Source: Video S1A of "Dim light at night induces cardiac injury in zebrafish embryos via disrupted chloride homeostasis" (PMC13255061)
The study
The authors keep zebrafish embryos under a normal light-dark cycle or with dim white light (2.25 lux) for six hours of each night, from 6 hours post-fertilization for 72 h, and examine the heart and circulation.

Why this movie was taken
It belongs to the blood flow comparison between the two light conditions. If it is S1A, the animal is an untreated control (14 h light/10 h dark). The line is Tg(gata1:DsRed), in which erythrocytes are red fluorescent. Live, unanesthetised fish were held on their side in 1% low-melting-point agarose and filmed by fluorescence microscopy. The methods describe recordings of at least 5 s of the cardiac region and the caudal vein. Single panel, red channel only; frame interval, playback speed and scale are not given.

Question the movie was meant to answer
How do erythrocytes move through the heart region and vessels of an embryo kept under this light condition?

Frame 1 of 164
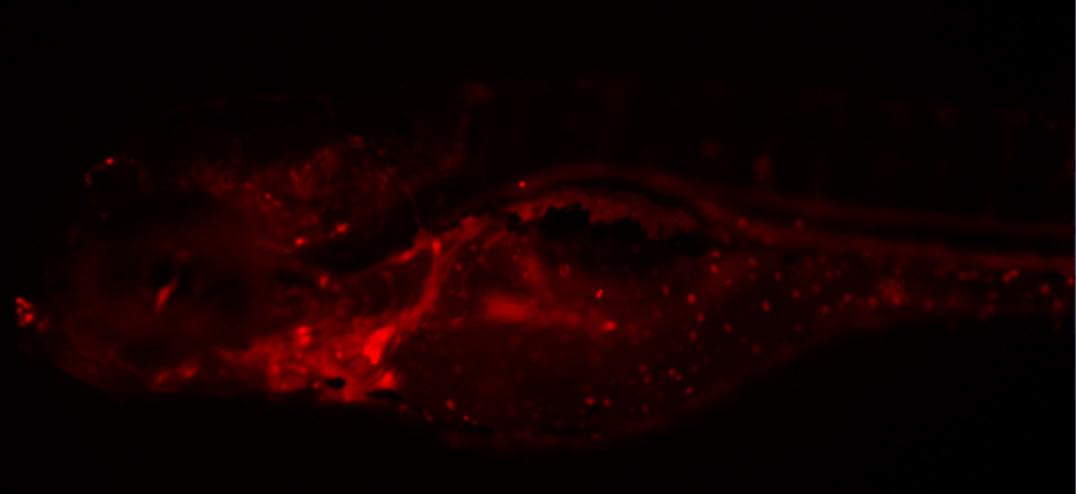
The zebrafish embryo runs a closed, single-circuit circulation, driven by a two-chambered heart under the throat, just in front of the yolk. Known anatomy gives the route: the atrium fills the ventricle, which ejects through the outflow tract into the pharyngeal arches. The dorsal aorta supplies the trunk, and the cardinal veins return blood through the common cardinal vein to the heart's inflow. In this line gata1 drives DsRed in erythrocytes, so local signal reports mainly how many red cells lie there. If the embryo was filmed at the end of treatment, it is about 3 days old and carries nucleated, mostly primitive red cells.

The circuit already holds blood: DsRed is strongest in the cardiac region, and a broad streak sloping down the front of the yolk toward it is probably the common cardinal vein. The dense patch where they meet is probably blood pooled at the inflow or in the atrium, while fainter parallel bands along the trunk fit the axial vessels. Scattered spots over the yolk may be skin cells or autofluorescence rather than flowing erythrocytes; dark patches are probably melanophores blocking light.

One frame cannot show beat phase or flow. The following frames test whether red cells return steadily and leave in pulses, the presumed control baseline for dim light at night.

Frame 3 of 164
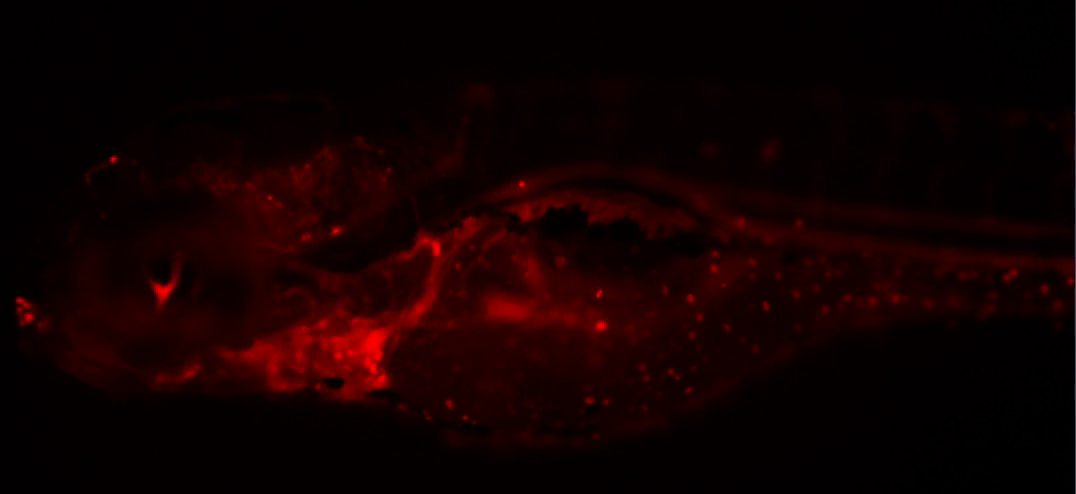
The heart has moved to a different phase of its beat, and its red cells have been redistributed. The compact DsRed mass at the inflow has given way to a broad, granular fill spanning more of the cardiac region, while the band around the ventral dark pigment patch loses about a quarter of its signal. The grains are probably single erythrocytes or small clumps. The simplest reading is a chamber against the yolk filling with venous blood as a ventral chamber empties, although overlap in this side view leaves atrium and ventricle unproven.

The lower end of the presumed common cardinal vein dims while its upper part stays loaded, as expected if red cells drained into the filling chamber. The paired bright spots at the front of the heart region and another spot behind the eye are gone, as expected if red cells passed on through vessels there. Beside the lens, the signal changes from a streak to a V while the eye stays in place, so red cells are probably entering hyaloid vessels.

The whole change falls in one frame step, after two repeats of the same image, so neither path nor speed can be read.

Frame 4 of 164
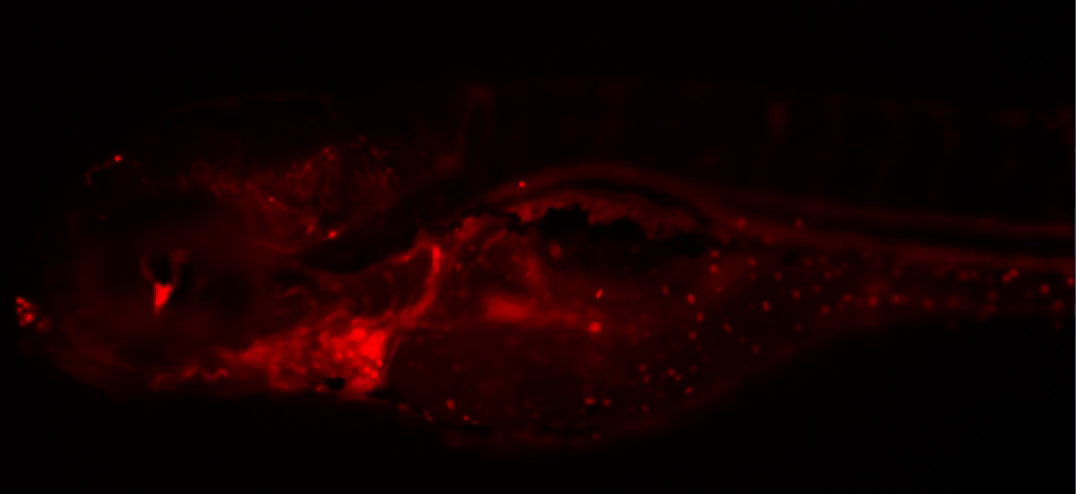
Red cells are still collecting at the venous end of the heart while the ventral side empties. The DsRed mass against the yolk becomes denser and wider, and the band around the ventral pigment patch keeps fading. This fits the atrium filling as the ventricle, probably the ventral band, loses red cells; in zebrafish the two chambers are known to fill and empty in alternation. The ring-shaped region farther forward fades too, so it may lie downstream of the ventricle. Overlap in this side view keeps the chamber assignment tentative.

The lower part of the presumed common cardinal vein narrows as the mass beside it grows, while brighter red cells enter its upper part, as expected of a column moving toward the heart. Ahead of the heart, a thin wavy vessel under the jaw now shows red cells, probably delivered by ejection through the outflow tract, although one appearance cannot tie it to the beat.

The V beside the lens has become a compact wedge while the eye stays in place, which favours red cells shifting in hyaloid vessels over eye rotation.

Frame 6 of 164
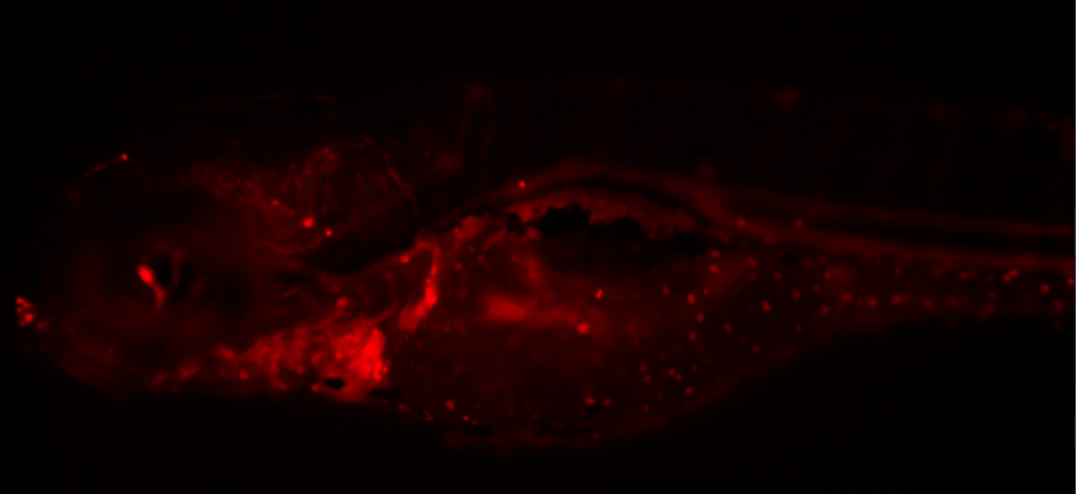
The heart's inflow is interrupted as the atrium reaches its fullest and begins to give up its red cells. The red cells in the presumed common cardinal vein shorten into a dense, blunt-ended slug, and a dark gap separates it from the heart. The DsRed mass at the venous end stays loaded but becomes more compact, and the ventral band starts to brighten. Atrial contraction raising pressure at the inlet and holding back venous blood would explain this. Red cells higher in the vein keep advancing and pack behind the slug, so delivery has not failed and no backflow is seen. Return here therefore looks pulsatile rather than steady.

Ahead of the heart, the wavy vessel under the jaw breaks into separate spots, as its column of red cells probably disperses. A spot above the heart appears and persists, and one behind the eye brightens, probably from red cells filling vessels seen end-on. Beside the lens, the wedge shifts stepwise up the front edge, trailing a thin tail, while the eye stays in place; this further favours red cells moving through hyaloid vessels.

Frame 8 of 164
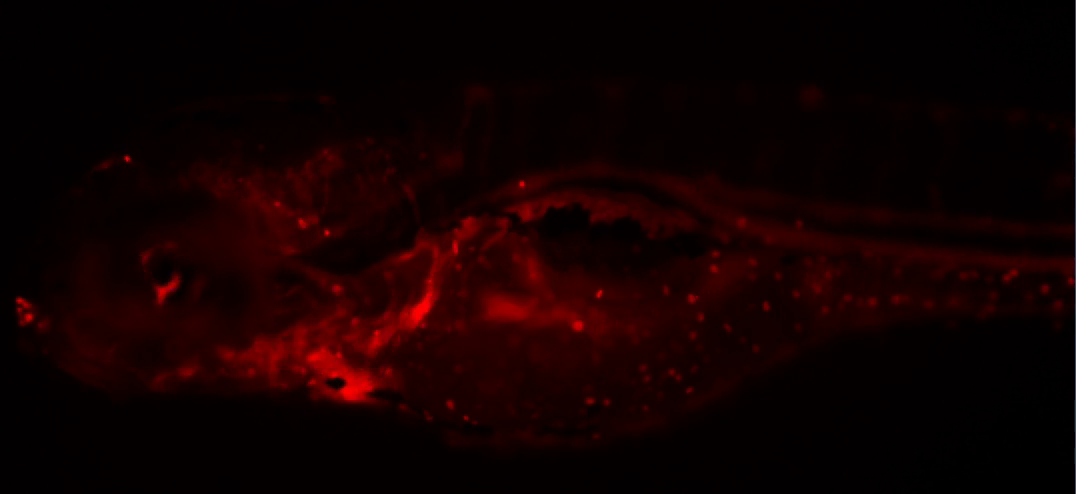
The heart appears to pass blood from atrium to ventricle, then reopen to venous return. First the dense DsRed mass against the yolk breaks up, while red cells fill a ventral band around the dark pigment patch. The presumed common cardinal vein still ends bluntly at that step, so atrial contraction into a relaxed ventricle is the likely explanation, although no cell can be followed through the valve. Then, with the ventral band still full, the vein's column extends toward the emptied area as a tapering, granular stream, which fits an atrium relaxing and refilling. This supports the earlier reading of an interrupted inflow and of the ventral region as the ventricle; the forward ring stays faint while the ventricle is full, as expected if it lies downstream.

The spot behind the eye fades as its red cells probably disperse. Beside the lens, signal drops from the front edge to the underside and then the rear edge. The eye does not move, so a second load of red cells, entering at the underside and taking the rear branch, is a likely explanation; this weakens the idea of one slug moving one way.

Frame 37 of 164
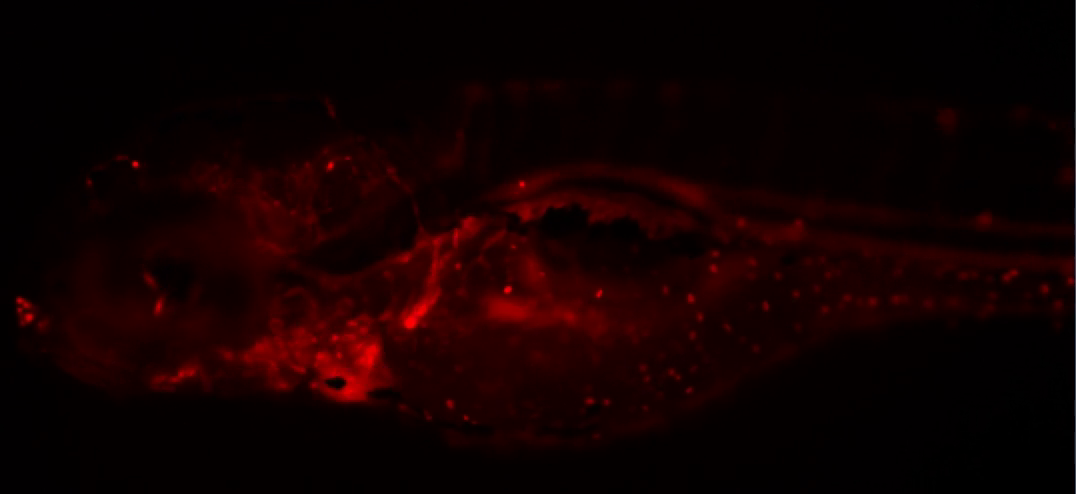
The heart is still running the same cycle many beats later: red cells gather at the venous end, pass to the ventral band, then refill from the vein. At this step the dense mass against the yolk has just broken into grains and the band around the pigment patch is refilling, while the common cardinal vein ends in a blunt slug, as expected in atrial contraction.

Over the latest beat, the ventral band empties as the venous mass builds and the forward ring and curved vessels ahead of it fill. This order supports the ventral region as ventricle, ejecting through a forward outflow side and probably into the pharyngeal arches. The vein is cut off while the atrium is still loaded, so venous return remains pulsatile.

Away from the heart, traffic runs in expected directions. Streaks of red cells pass tailward along the upper axial vessel, the dorsal aorta, and headward along the lower one, the posterior cardinal vein. One bright red cell or clump creeps headward over the front yolk, far slower than axial flow, probably in the subintestinal vein, where headward flow is known (PMC4689221). The bright spot above the ear also creeps upward through the beat, so it is probably a slow red cell rather than a lodged one.

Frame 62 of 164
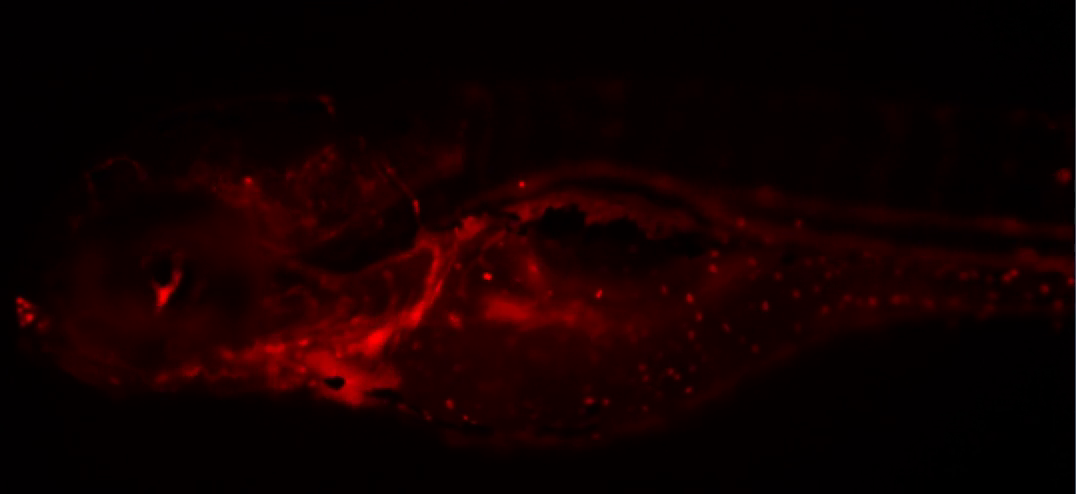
The heart keeps the same sequence after more beats, and the current phase is early atrial refilling. Red cells crowd the atrium while the ventral band is depleted; the atrial mass then breaks up as that band, the likely ventricle, refills. The common cardinal vein ends bluntly at this transfer, then pours a tapering stream into the emptied atrium while the ventricle is still full. Its recurrence supports atrial contraction, rather than a chance gap in red cells, as the cause of the interrupted inflow.

The bright red cell or small clump above the ear can now be followed: it crosses the top of the ear region, turns down a thin vessel behind it, probably the posterior cerebral vein, and heads for the trunk veins. It moves fastest as it enters this vessel and slows progressively from atrial packing through atrial emptying. Back-pressure may therefore reach small head veins, though a fading arterial pulse or a local change in vessel width could also explain one such descent.

Forked signal beside the lens recurs and brightens. The eye stays in place and the brightenings do not keep step with the heartbeat, so red cells probably pass through the hyaloid vessels in irregular groups.

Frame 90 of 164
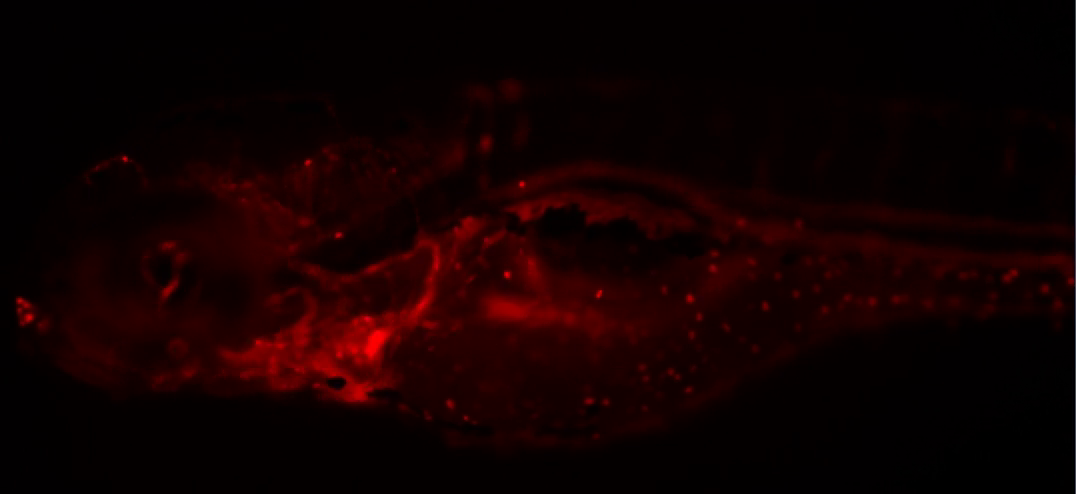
The heart keeps the same pattern after more beats, and here early ventricular ejection probably overlaps atrial refilling. The ventral band still holds red cells but is thinning, while a hooked vessel ahead of it fills, probably in the pharyngeal arches. The two chambers' timing is now clearer: the atrium loads gradually over several steps, then transfers its red cells to the ventricle within one step, as expected of slow venous filling followed by brisk atrial contraction. That step may be longer than the others, because frames were unevenly sampled.

Red cells now occupy two upright columns behind the head that were dim before, and they move in opposite directions. They climb the rear column from the level of the dorsal aorta toward the back, and descend the front one. This fits a neighbouring arterial and venous intersegmental vessel. A clump waits at the top of the front vessel before dropping through it, so these fine branches carry sparse, intermittent traffic.

Next to the ear, a single spot moves forward and then rearward on a slightly lower line while the pigment below stays put, as expected if one red cell rounds a bend. The posterior cerebral vein has lost its earlier bright cell. The sustained sequence argues against failing flow, but gives no absolute heart rate.

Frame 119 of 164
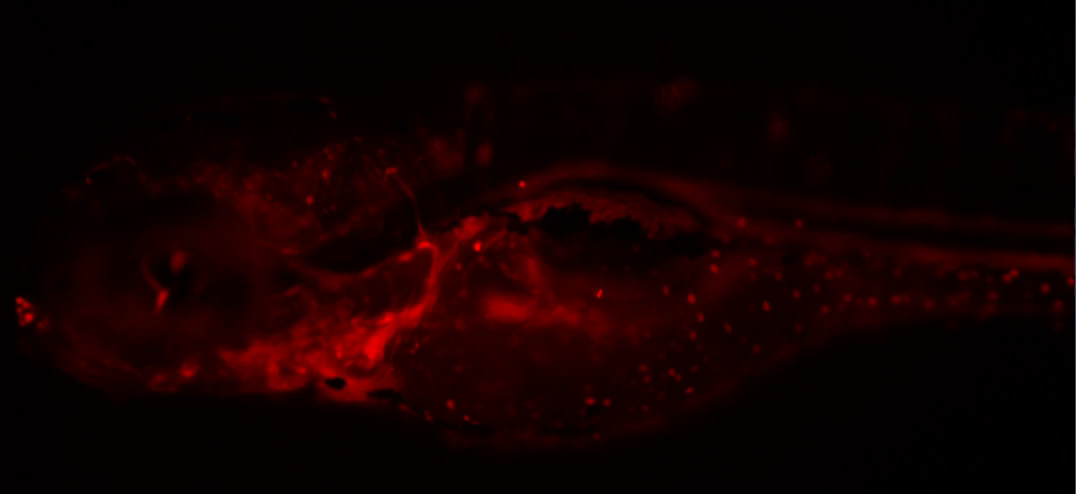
The heart keeps its sequence, and this beat shows inflow stopping before the atrium visibly empties. Red cells pack the atrium into a dense block while the presumed common cardinal vein thins and breaks into a blunt slug; then the block disperses, the ventral ventricle fills, and the vein rejoins the atrium. Cut-off could therefore reflect high pressure in a full atrium or contraction beginning at the inlet, where zebrafish pacemaker cells are known to lie (PMC3473062). The cut-off image is simply repeated three times before a large jump, so its length cannot be read.

Behind the ear, the presumed posterior cerebral vein carries red cells again. One creeps along the dorsal edge of the ear region, then speeds up as it turns down the vein while the atrium is packing. After the jump it has left its place and the vessel lights as a streak down to its junction with the main head vein. The cell's apparent stop is only the repeated image, so this passage gives no sign that the cut-off halts flow there.

In the front upright column behind the head, a waiting clump drops down the vessel, while blurred spots occupy the dorsal trunk, probably red cells in fine vessels there. Traffic remains patchy, with no sign of failing circulation.

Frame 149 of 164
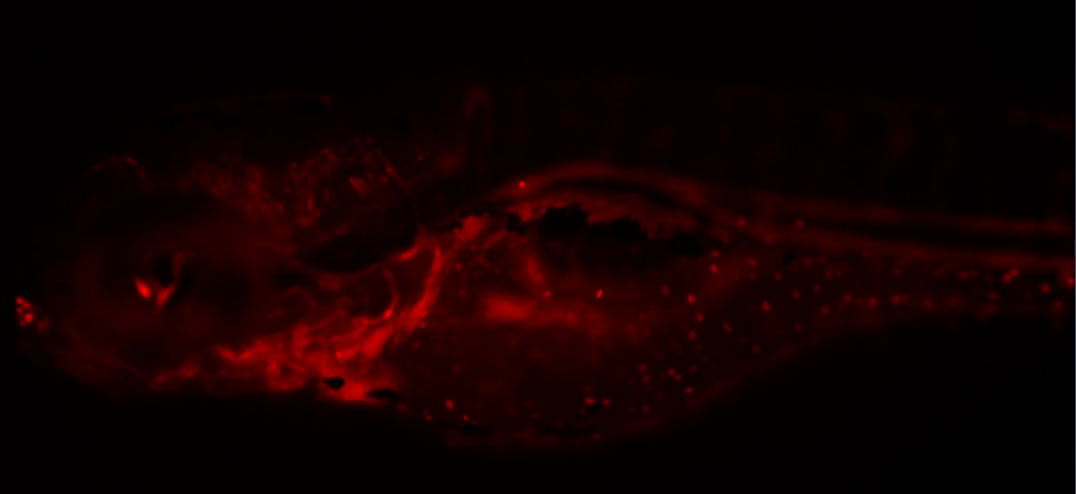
The heart still runs the same cycle near the end of the recording: the atrium packs over several steps while the ventral ventricle empties, then gives up its dense mass as the band around the pigment patch refills. The presumed common cardinal vein is thinned and cut off while the atrium is fullest, then rejoins it. The forward ring brightens during ventricular emptying and fades afterward, supporting its place on the outflow side.

A red-cell clump appears at the atrium's upper edge during this ejection, shifts rearward as the atrium empties, and is followed by filling of a thin curved vessel ahead of the vein. Movement away from the heart fits a posterior pharyngeal arch artery, although a separate vein filling there is possible.

Beside the lens, a bright clump shifts from the V's apex to its front while the V and the eye stay in place, favouring moving red cells over eye rotation. The presumed posterior cerebral vein has lost most of its red cells. Dimmer blurred cells still cross the dorsal trunk, and some descend an intersegmental vessel there. Red cells keep streaming tailward in the dorsal aorta and headward in the posterior cardinal vein, so fine-branch traffic varies without visible circulatory failure.

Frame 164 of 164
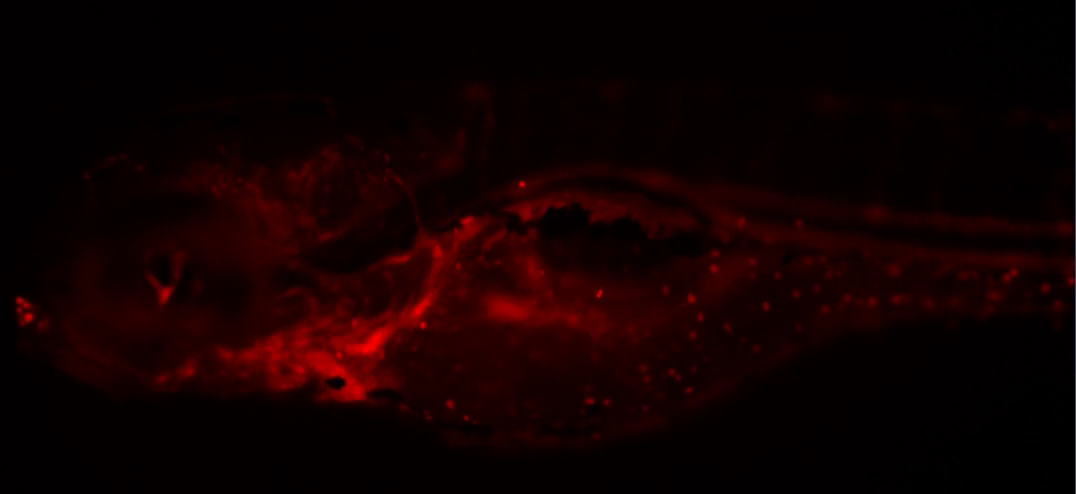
The recording closes with the heart in early atrial refilling against a full ventricle. Red cells pack the atrium while the presumed common cardinal vein shortens to a blunt slug; the atrial mass then breaks into grains as the ventral band fills, and the vein finally sends a tapering stream into the emptied chamber. The ventral band again forms an oblique column running from the pigment patch toward the forward ring, probably the filled ventricle lining up with its outflow.

Behind the ear, a red-cell clump travels down the presumed posterior cerebral vein to its junction with the main head vein. It moves briskly while the atrium is packed and keeps advancing while the main vein is cut off; its only pause is a repeated frame. Venous cut-off therefore does not visibly stop flow in this small vein.

The system remains stable to the end: pulsatile venous return, alternating chambers, opposite streams in the two axial vessels and intermittent fine-branch traffic. Heart rate in beats per minute, absolute flow speed and any light effect cannot be judged from this movie alone.

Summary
A two-chambered heart drives this embryo's single circuit, and DsRed-positive erythrocytes show its pumping. About 22 beats fall in 164 frames, or roughly 7.4 frames per beat. In each beat the atrium fills over several frames while the ventral band, the likely ventricle, empties; the two signals are in opposite phase. The atrium then passes its red cells on within one or two frames. The forward ring brightens about two frames after the ventral band is fullest, which places it on the outflow side. Venous return pulses too: the presumed common cardinal vein is cut off from the heart at frames 6, 37 and 116, then streams into it again at frames 8, 119 and 164.

Beyond the heart, red cells stream tailward in the dorsal aorta and headward in the posterior cardinal vein. Head vessels, intersegmental vessels and the yolk's subintestinal vessels carry sparse, intermittent cells. The pulse probably continues into the pharyngeal arches, but signal in the jaw vessel, the eye and the axial vessels does not clearly follow the beat. The sequence persists from frame 1 to frame 164 without visible failure. The frame interval is unknown, 33 frames repeat the one before and some steps are unusually large, so times cannot be given in seconds.

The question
The movie answers the question largely in terms of route and direction. In the heart region, erythrocytes return along the common cardinal vein in pulses, fill the atrium, pass to the ventricle and leave toward the arches. Frames 6–8, 37, 119 and 164 show this best. In the trunk, opposite streams fill the two axial vessels, each shifting by a similar distance per frame. Near frame 90 red cells climb one intersegmental vessel and descend its neighbour. One red cell or clump can be followed from above the ear at frame 37 down the posterior cerebral vein by frame 61.

Chamber overlap leaves the valve crossing inferred. Without a scale or frame interval, absolute speed and heart rate are unknown. The identity of the movie as a control is inferred, and one animal cannot reveal a light effect.

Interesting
1. The vein's column is cut off from the heart around atrial fullness and transfer (frames 6, 37 and 116). This could mean inlet closure or pressure from a full atrium. Red cells higher in the vein run only toward the heart where they can be followed, so backflow is less likely, though a brief one near the inlet could be missed. I am confident of the interruption but not its cause. Fast light-sheet imaging of myocardium and red cells together, with and without slowed pacing, would separate these.

2. Signal beside the lens changes from streak to wedge to V (frames 1, 3, 4, 119 and 164). The eye stays in place and the signal traces one fixed loop, so red cells moving in hyaloid vessels, which already hug the lens at 2.5 days (PMC2169232), are the likely cause. The changes do not keep step with the heartbeat, so groups of cells probably arrive irregularly. I am fairly confident of moving cells, less so of which eye vessel. An endothelial reporter would settle it.

3. Red cells creep headward over the front yolk, while many spots on the rear yolk stay fixed. One bright clump can be followed from frame 1 to frame 33 at about a tenth of the axial streams' pace. Its path fits the subintestinal vein, where flow is known to run headward (PMC4689221). The fixed spots may be skin cells or autofluorescence. I am confident that cells move there and moderately sure of the vessel. An endothelial reporter, plus non-transgenic siblings, would test both.

